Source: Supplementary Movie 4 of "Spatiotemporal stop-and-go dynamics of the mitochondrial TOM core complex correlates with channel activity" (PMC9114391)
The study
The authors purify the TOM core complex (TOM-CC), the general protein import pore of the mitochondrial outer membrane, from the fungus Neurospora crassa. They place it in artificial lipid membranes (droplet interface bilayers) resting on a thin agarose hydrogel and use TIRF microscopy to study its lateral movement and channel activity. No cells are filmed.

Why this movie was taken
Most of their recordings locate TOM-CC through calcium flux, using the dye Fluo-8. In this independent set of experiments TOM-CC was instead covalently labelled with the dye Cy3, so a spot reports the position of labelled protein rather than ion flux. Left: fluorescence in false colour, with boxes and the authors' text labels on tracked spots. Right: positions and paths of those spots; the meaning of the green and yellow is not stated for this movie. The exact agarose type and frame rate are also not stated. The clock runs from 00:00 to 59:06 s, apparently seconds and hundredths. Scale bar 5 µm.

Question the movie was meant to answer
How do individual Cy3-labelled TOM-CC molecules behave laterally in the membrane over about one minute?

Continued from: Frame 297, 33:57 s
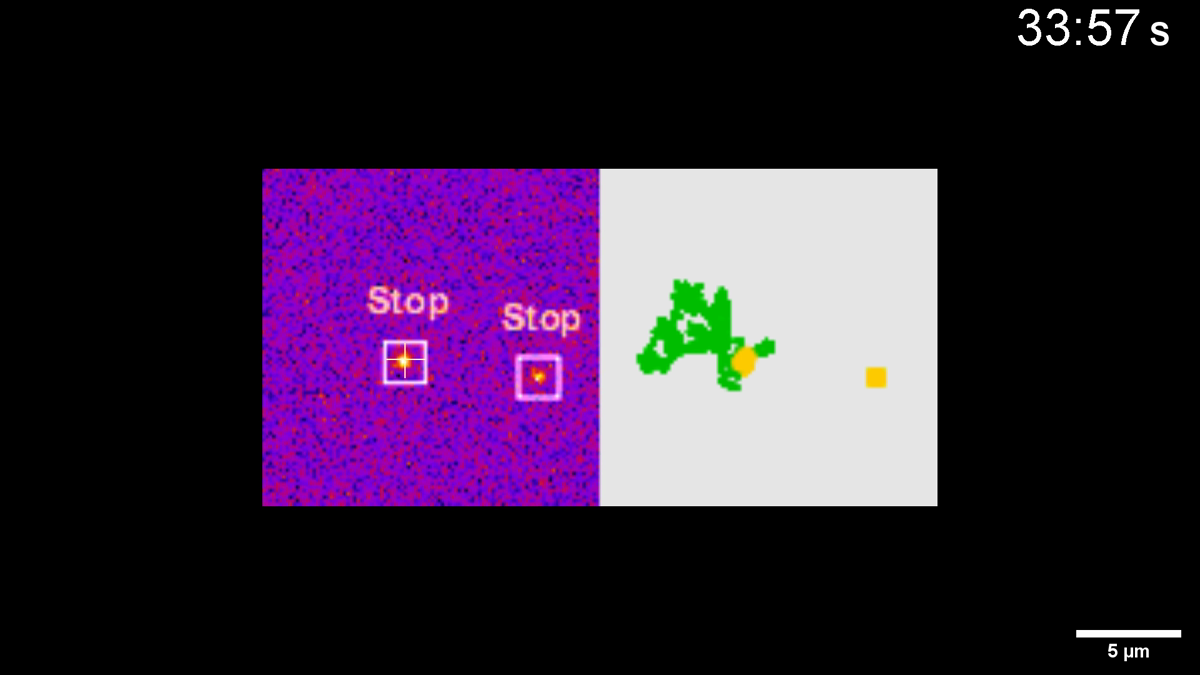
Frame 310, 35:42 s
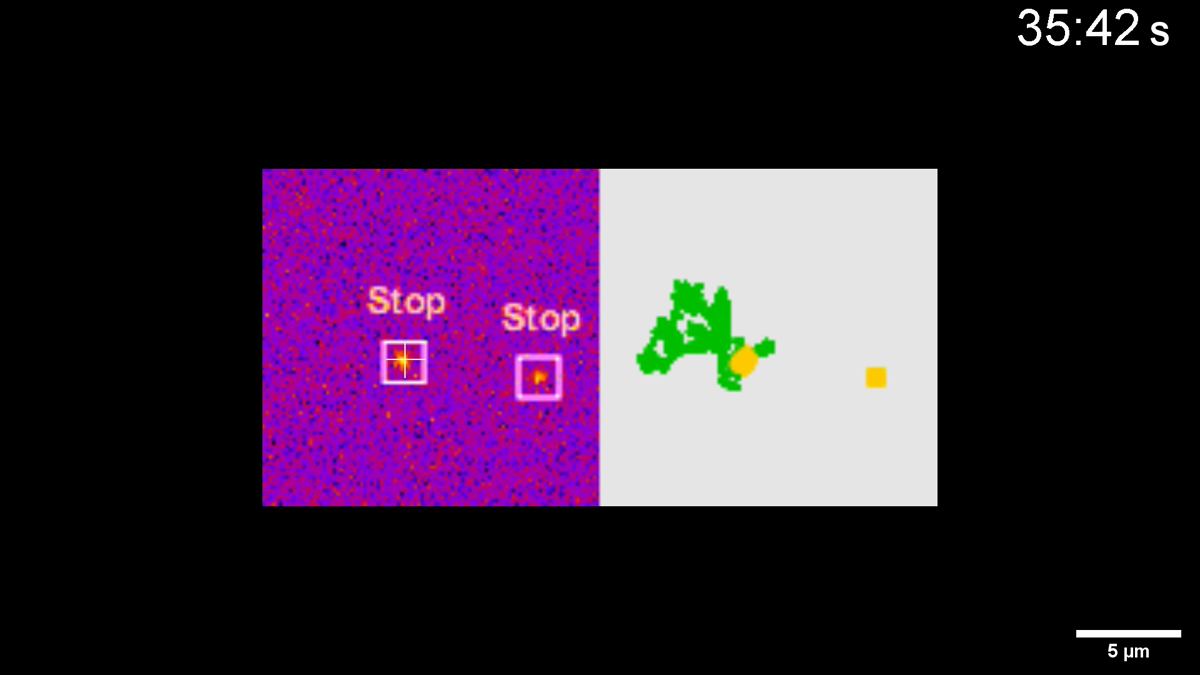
The recaptured TOM-CC particle is now held firmly at its release site, so the arrest suspected in the last note is real and not a chance crossing. Over 1.75 s it stays within about 0.1 µm, roughly the precision of the tracking. At its earlier 0.3 µm²/s, a freely diffusing particle would typically have moved more than 1 µm, and staying this still through every successive position would be very unlikely.

The same labelled particle has therefore gone from trapped to mobile to trapped, so its trapping is reversible and its mobility was not permanently lost or gained. A short-range contact with a fixed feature, probably in the agarose, remains the simplest explanation, though an immobile unlabelled complex still fits.

Both particles are now dimmer: the recaptured one has lost about a third of the Cy3 signal it had just before, and the neighbour's drops by more than a third near 34.2 s. The neighbour did not change its movement, so the dimming is not a mark of capture. Bleaching at nearly the same moment or a fall in excitation could explain it. There is no rise that would suggest joining a labelled complex, and Cy3 cannot show whether the pores are open.

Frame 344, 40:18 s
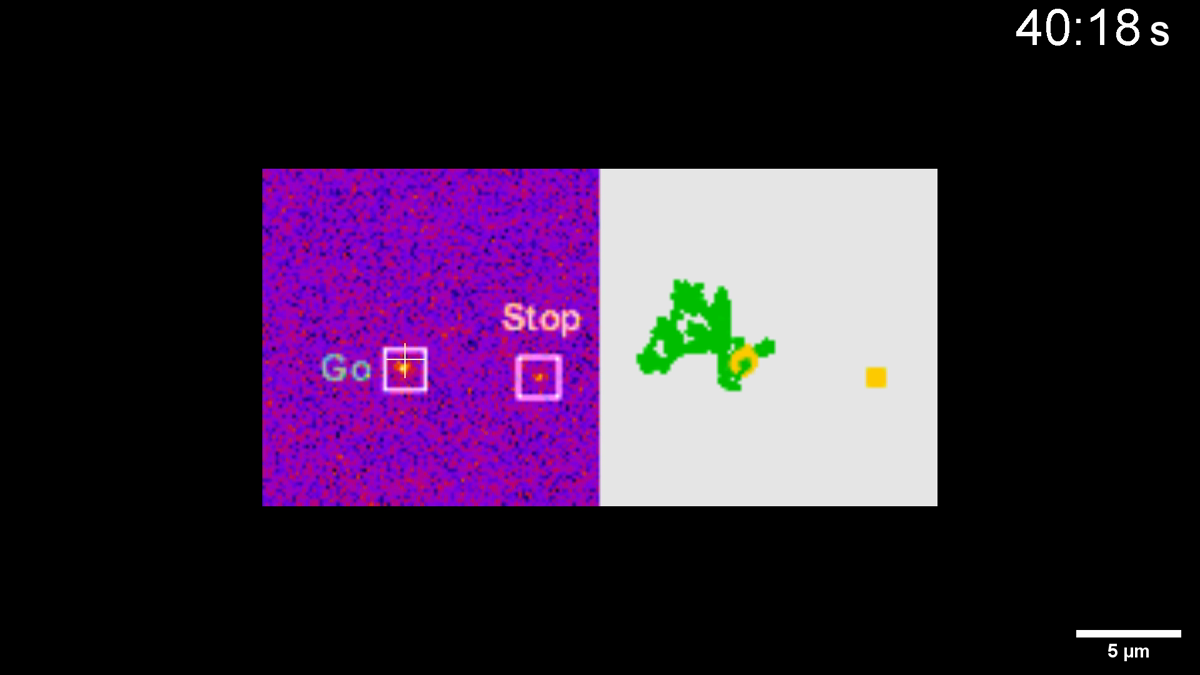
The recaptured TOM-CC particle is breaking free of its trap a second time, while its neighbour stays anchored. It remains at the site to within about 0.1 µm until about 39.8 s. It then shifts by 0.2 and 0.4 µm in successive positions and stays about 0.3 µm off at 40.3 s, marked "Go" since 39.6 s. Several positions in a row now exceed its jitter during the hold, but all lie close to the site, so whether it is really diffusing again depends on what it does next.

This second hold lasted about 5.8 s, and the first lasted at least 3.4 s, so the contact probably breaks thermally after seconds, as a weak, reversible interaction would. The neighbour has now been held for 40 s. If its contact released as readily, such a long hold would be unlikely, which favours a tighter or multiple attachment, although two releases are few to judge by. Cy3 brightness flickers around the reduced level without a step at release, giving no sign that a labelled partner was lost.

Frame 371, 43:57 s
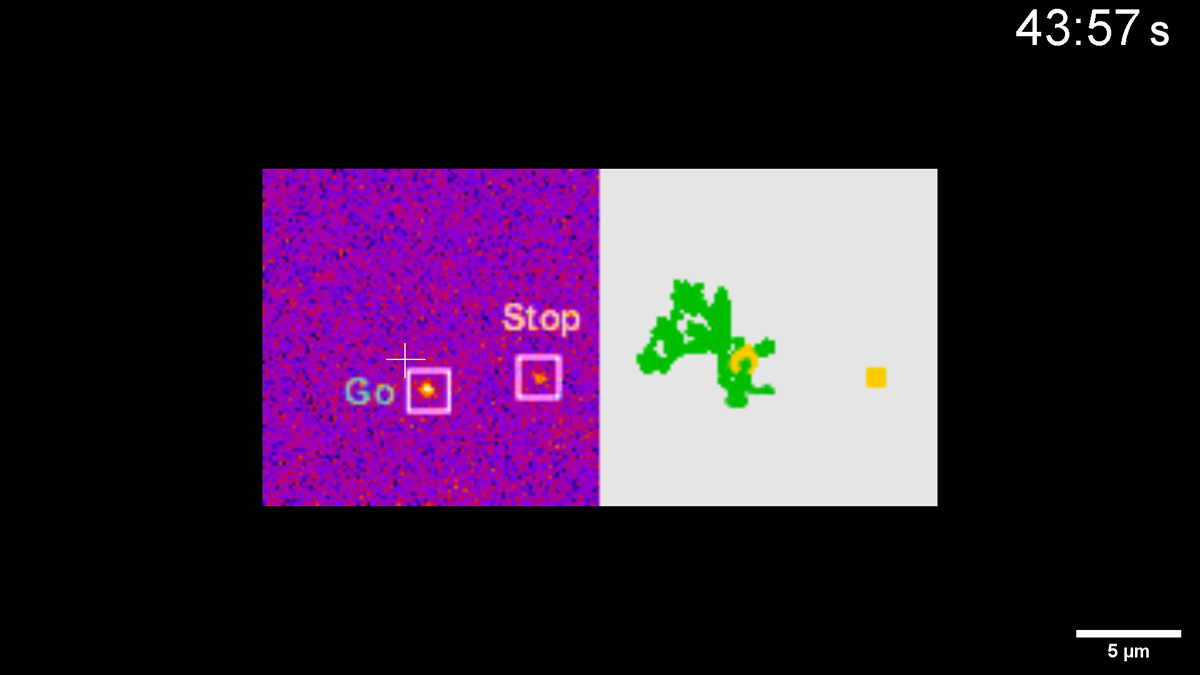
The TOM-CC particle has truly broken free a second time, confirming that the small shift in the last note was the start of renewed diffusion, while its neighbour stays anchored. It creeps about 0.4 µm by 41.0 s, then moves about 1.4 µm in the next half second onto mostly fresh membrane. It doubles back to within about 0.65 µm of the release site by 42.6 s, lingers there for about half a second, turns away without being caught, and ends about 1.8 µm from it.

Its steps give roughly 0.25 to 0.3 µm²/s, as before capture, so the hold left no detectable lasting drag. That fits reversible contact with a fixed feature, probably in the agarose, better than a lasting change in the protein. Coming this near uncaptured fits a short-range trap. The last steps happen to head toward the neighbour, still over 5 µm away, so direct attraction is unlikely. The neighbour's Cy3 signal briefly brightens and fades in place, most simply flicker.

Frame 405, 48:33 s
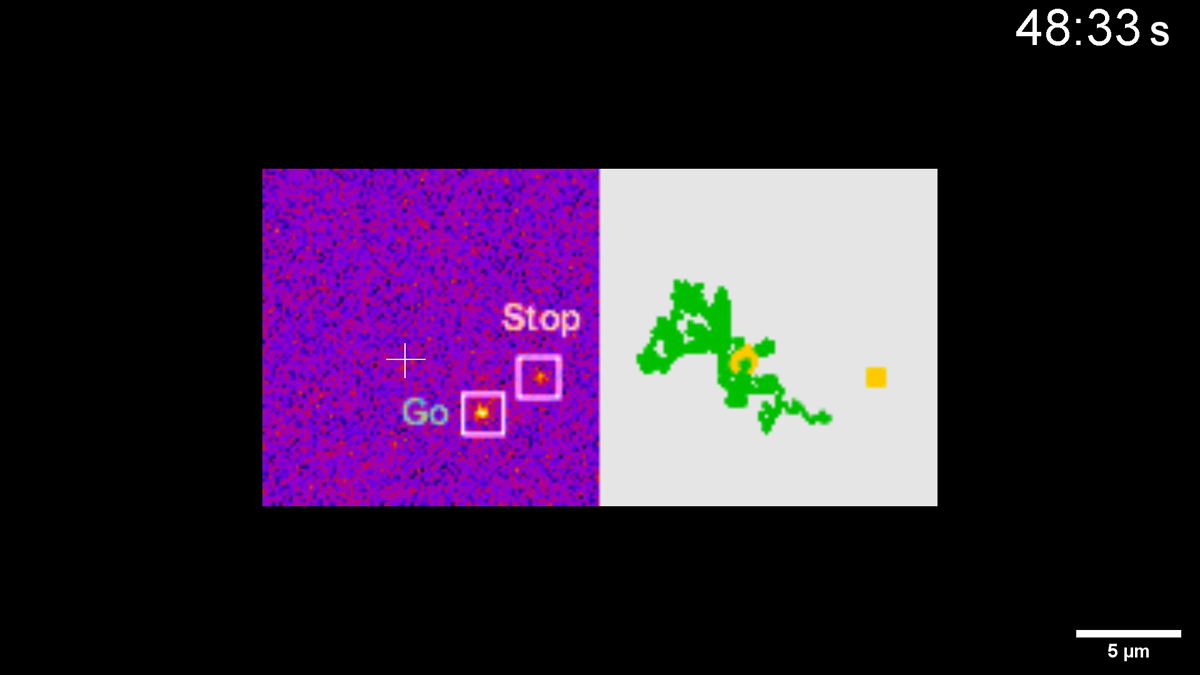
The released TOM-CC particle is diffusing freely across membrane it has not visited before, and this has brought it closer to its trapped neighbour than at any earlier point in these notes. After drifting about 0.6 µm it moves sideways by about 1.7 µm in under a second. It then turns toward the neighbour and covers over 3 µm in about 2.2 s, reaching 5 µm from its release site and 2.9 µm from the neighbour near 48.4 s. It steps back about half a µm at the end, to about 4.5 µm from its release site and 3.2 µm from the neighbour.

The steps give about 0.3 to 0.4 µm²/s, the same as before, so the long advance needs no change in the lipid. Since the particle first moved away from the neighbour, and micrometres far exceed the reach of contact between complexes, the approach is probably chance. No recapture on this fresh ground again suggests sparse or inefficient traps. The neighbour's Cy3 signal only flickers in place, so its hold now exceeds 48 s, strengthening the case for a tighter attachment.

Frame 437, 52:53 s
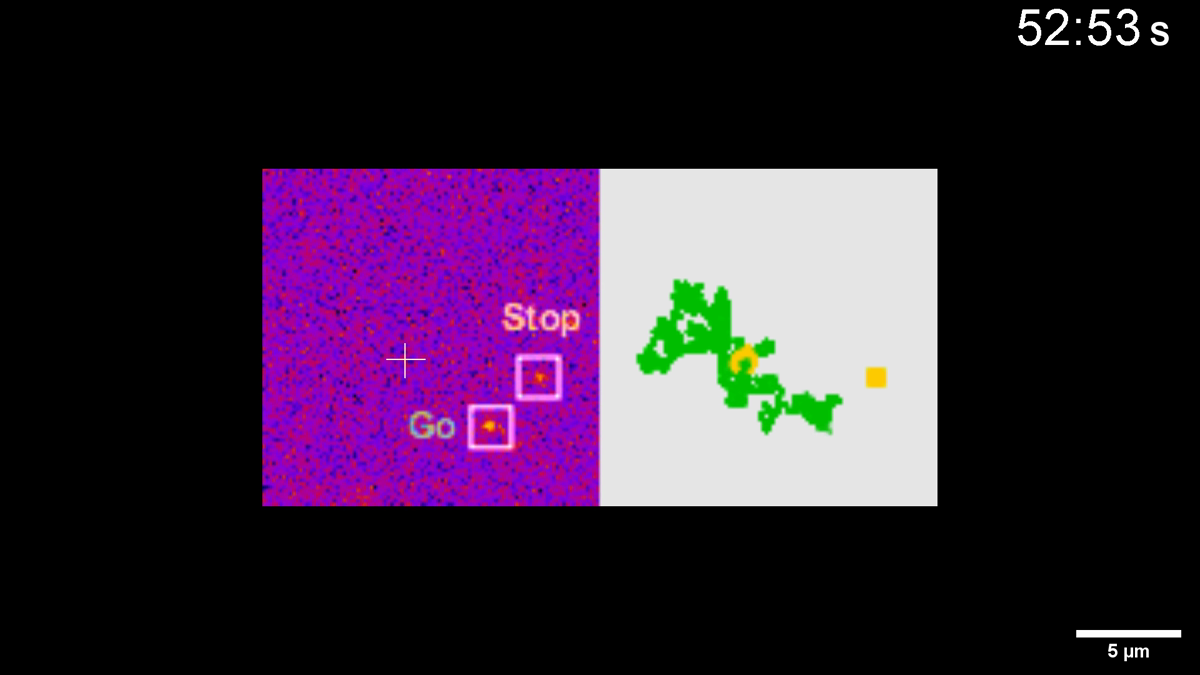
The released TOM-CC particle is still diffusing, but its moves now largely cancel, so it explores one patch of membrane about 2 µm wide instead of travelling on. It first comes within about 2.1 µm of its trapped neighbour at 49.5 s, its closest approach in these notes. It then retreats to about 4.2 µm by 50.6 s, swings back, and ends about 3.3 µm from the neighbour and 5.1 µm from its release site. It covers over 10 µm of path for only 0.7 µm of net displacement.

Retreating after the approach supports reading that approach as chance, not attraction. The steps give about 0.25 to 0.3 µm²/s, as before, so mobility has not fallen. A small net displacement is common in a random walk, and neither a corral nor a weak trap is needed to explain it. The mobile particle's Cy3 signal rises and then dims, most simply flicker, with no sign of a labelled partner joining or leaving. The neighbour has now been held for over 52 s.

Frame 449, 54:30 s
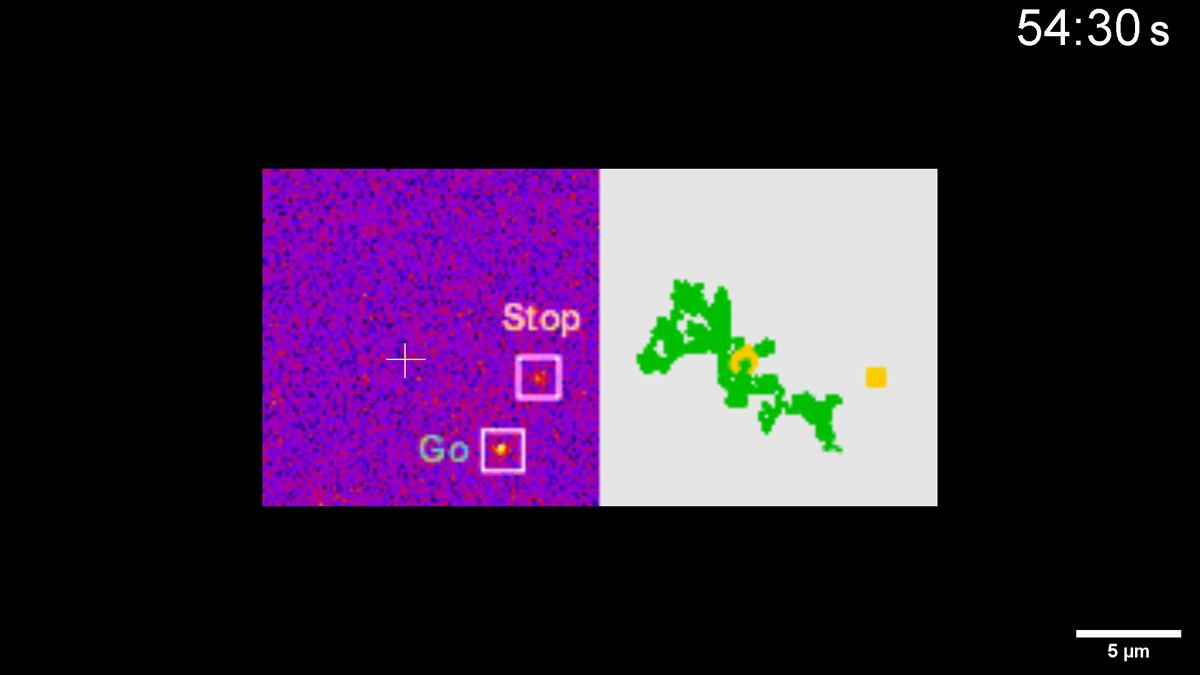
The released TOM-CC particle is still diffusing and has now left the patch of membrane it had been exploring, ending about 6.3 µm from its release site, the farthest in these notes. Over about 1.6 s it shifts 0.6 µm sideways and outward, slows to a few tenths of a µm per step, then moves on by about 0.4 and 0.7 µm. Its path grows a narrow spur onto fresh membrane, which further weakens the case for a corral or lasting trap there.

The steps give about 0.2 µm²/s, so the slow middle phase is most simply chance, although a brief weak contact remains possible. The particle also moves farther from its neighbour, to about 3.9 µm, again arguing against attraction. Its Cy3 signal dims and recovers within a fraction of a second, which fits flicker better than loss of a labelled partner. The neighbour flickers in place, now held for over 54 s.

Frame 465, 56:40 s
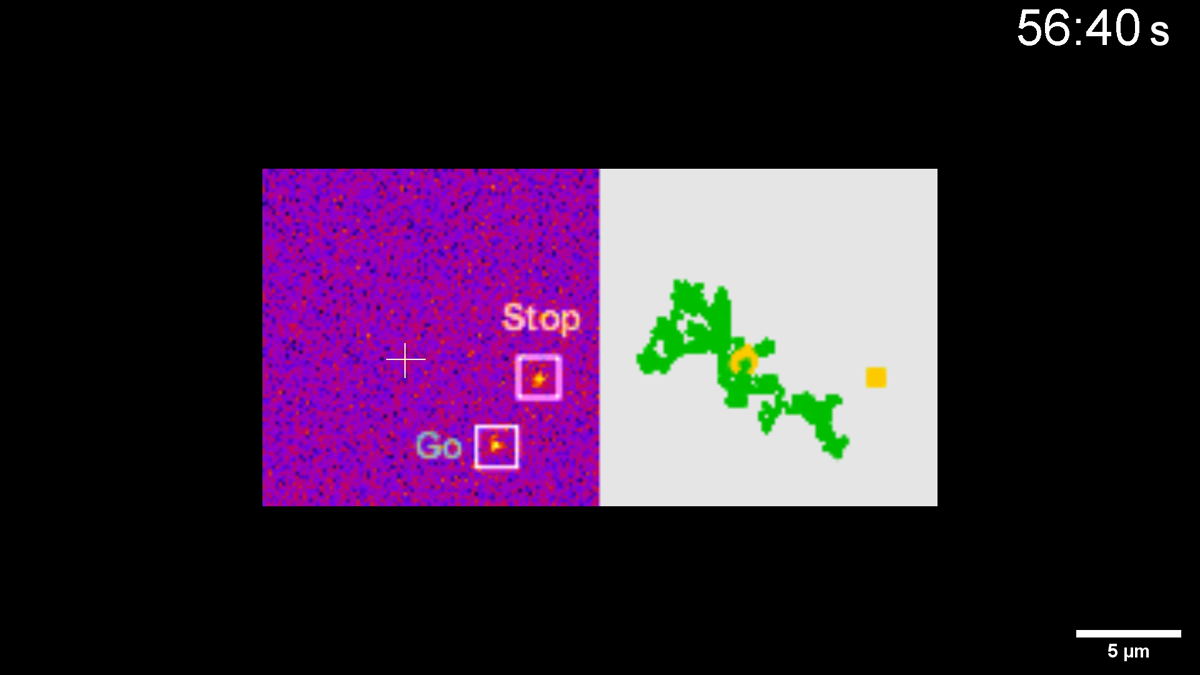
The released TOM-CC particle is still mobile, but its moves cancel, so it explores a small patch of membrane at the end of its path while its neighbour stays anchored. Over about 2.2 s it drifts back roughly 0.5 µm by 55.2 s, slips sideways, then moves outward by nearly 0.8 µm before reversing by about 0.5 µm. It covers about 4.5 µm of path yet ends only about 0.3 µm from where it began and 6 µm from its release site.

Its excursions span 0.6 to 0.95 µm, far more than the 0.1 µm jitter of its earlier hold, so this is not recapture. The steps give about 0.2 µm²/s, but displacements over half a second correspond to under 0.1, because the moves keep reversing. So small a net shift has less than a one in ten chance in any one interval, but is unremarkable among many; a brief local constraint cannot be excluded. Both Cy3 signals only flicker. The neighbour has now been held for over 56 s.

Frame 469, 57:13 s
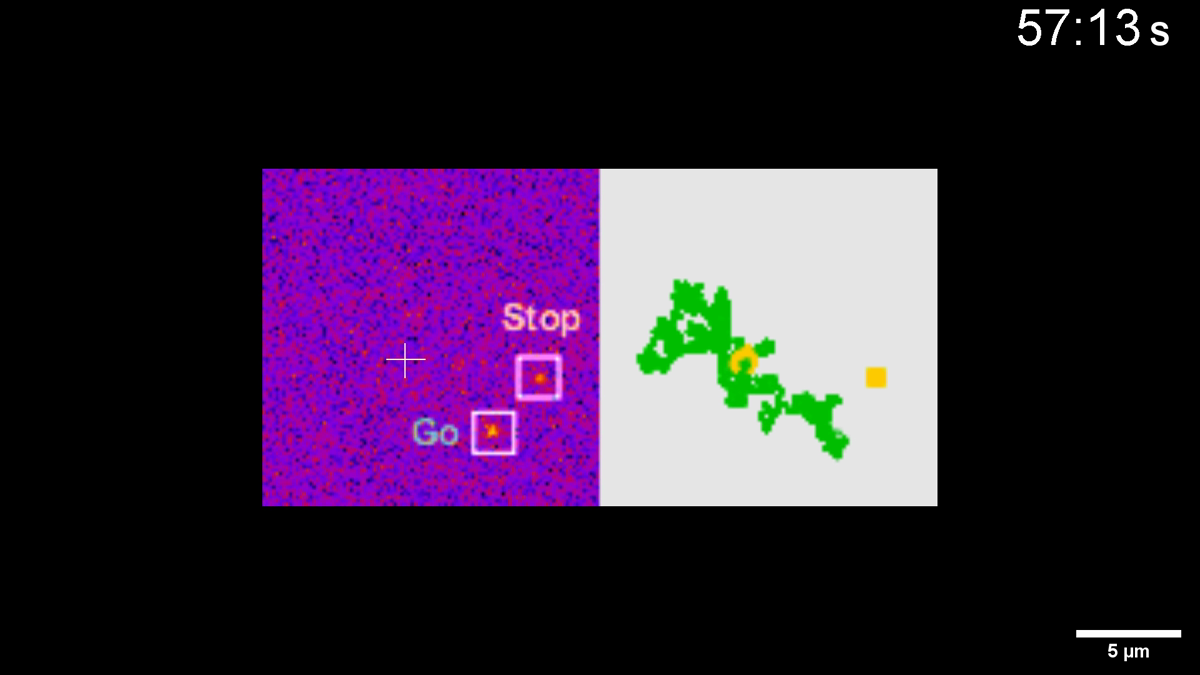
The released TOM-CC particle is still diffusing, and its back-and-forth steps argue against recapture at the end of its path. In about 0.55 s it jumps roughly 0.6 µm back toward ground it crossed earlier, returns by about the same distance and reverses again, then makes a smaller shift of about 0.2 µm. It ends about 0.7 µm from where it began and 5.4 µm from its release site, adding almost no new membrane to its track.

These short steps give about 0.5 to 0.6 µm²/s, but net displacement over the whole interval gives about 0.2. Repeated reversals could mean brief local confinement, and position error on dim spots would inflate short-step values, but four steps cannot distinguish either from chance. The neighbour stays anchored past 57 s. Its Cy3 signal dims at the end without shifting, most simply flicker, and the gap of 3.4 µm still rules out direct contact.

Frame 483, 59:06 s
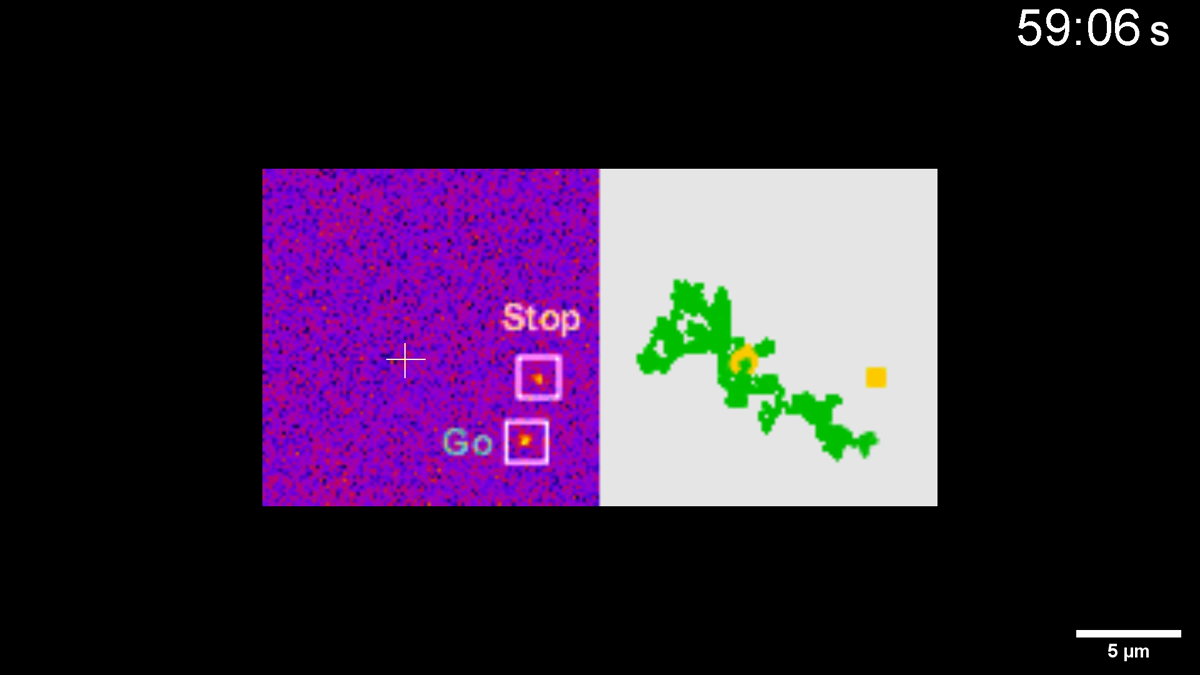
The released TOM-CC particle escapes the patch it had been revisiting, which weakens the idea of confinement there, and it is still freely mobile as the movie ends. After to-and-fro steps it moves onto fresh membrane, covering about 1.5 µm between 57.7 and 58.2 s. It reaches about 7.4 µm from its release site near 59.0 s, its farthest point in these notes, and ends about 6.9 µm from it and 3.0 µm from its neighbour. Its steps give about 0.3 to 0.5 µm²/s.

In the last second it ends near where that spell began, but only because its moves cancel: it ranges over more than 0.6 µm, with single steps up to about 0.7 µm. That is far more than the 0.1 µm jitter of its earlier hold, so there is no sign of re-arrest, and it stays marked "Go".

Its Cy3 signal is about a quarter lower than around 54 s, most simply further bleaching, while the neighbour's brightens and fades in place and was held throughout. So one particle switched reversibly between trapped and mobile, while the other was never seen to release. Agarose contact is the likely cause of trapping, but this movie does not prove it.

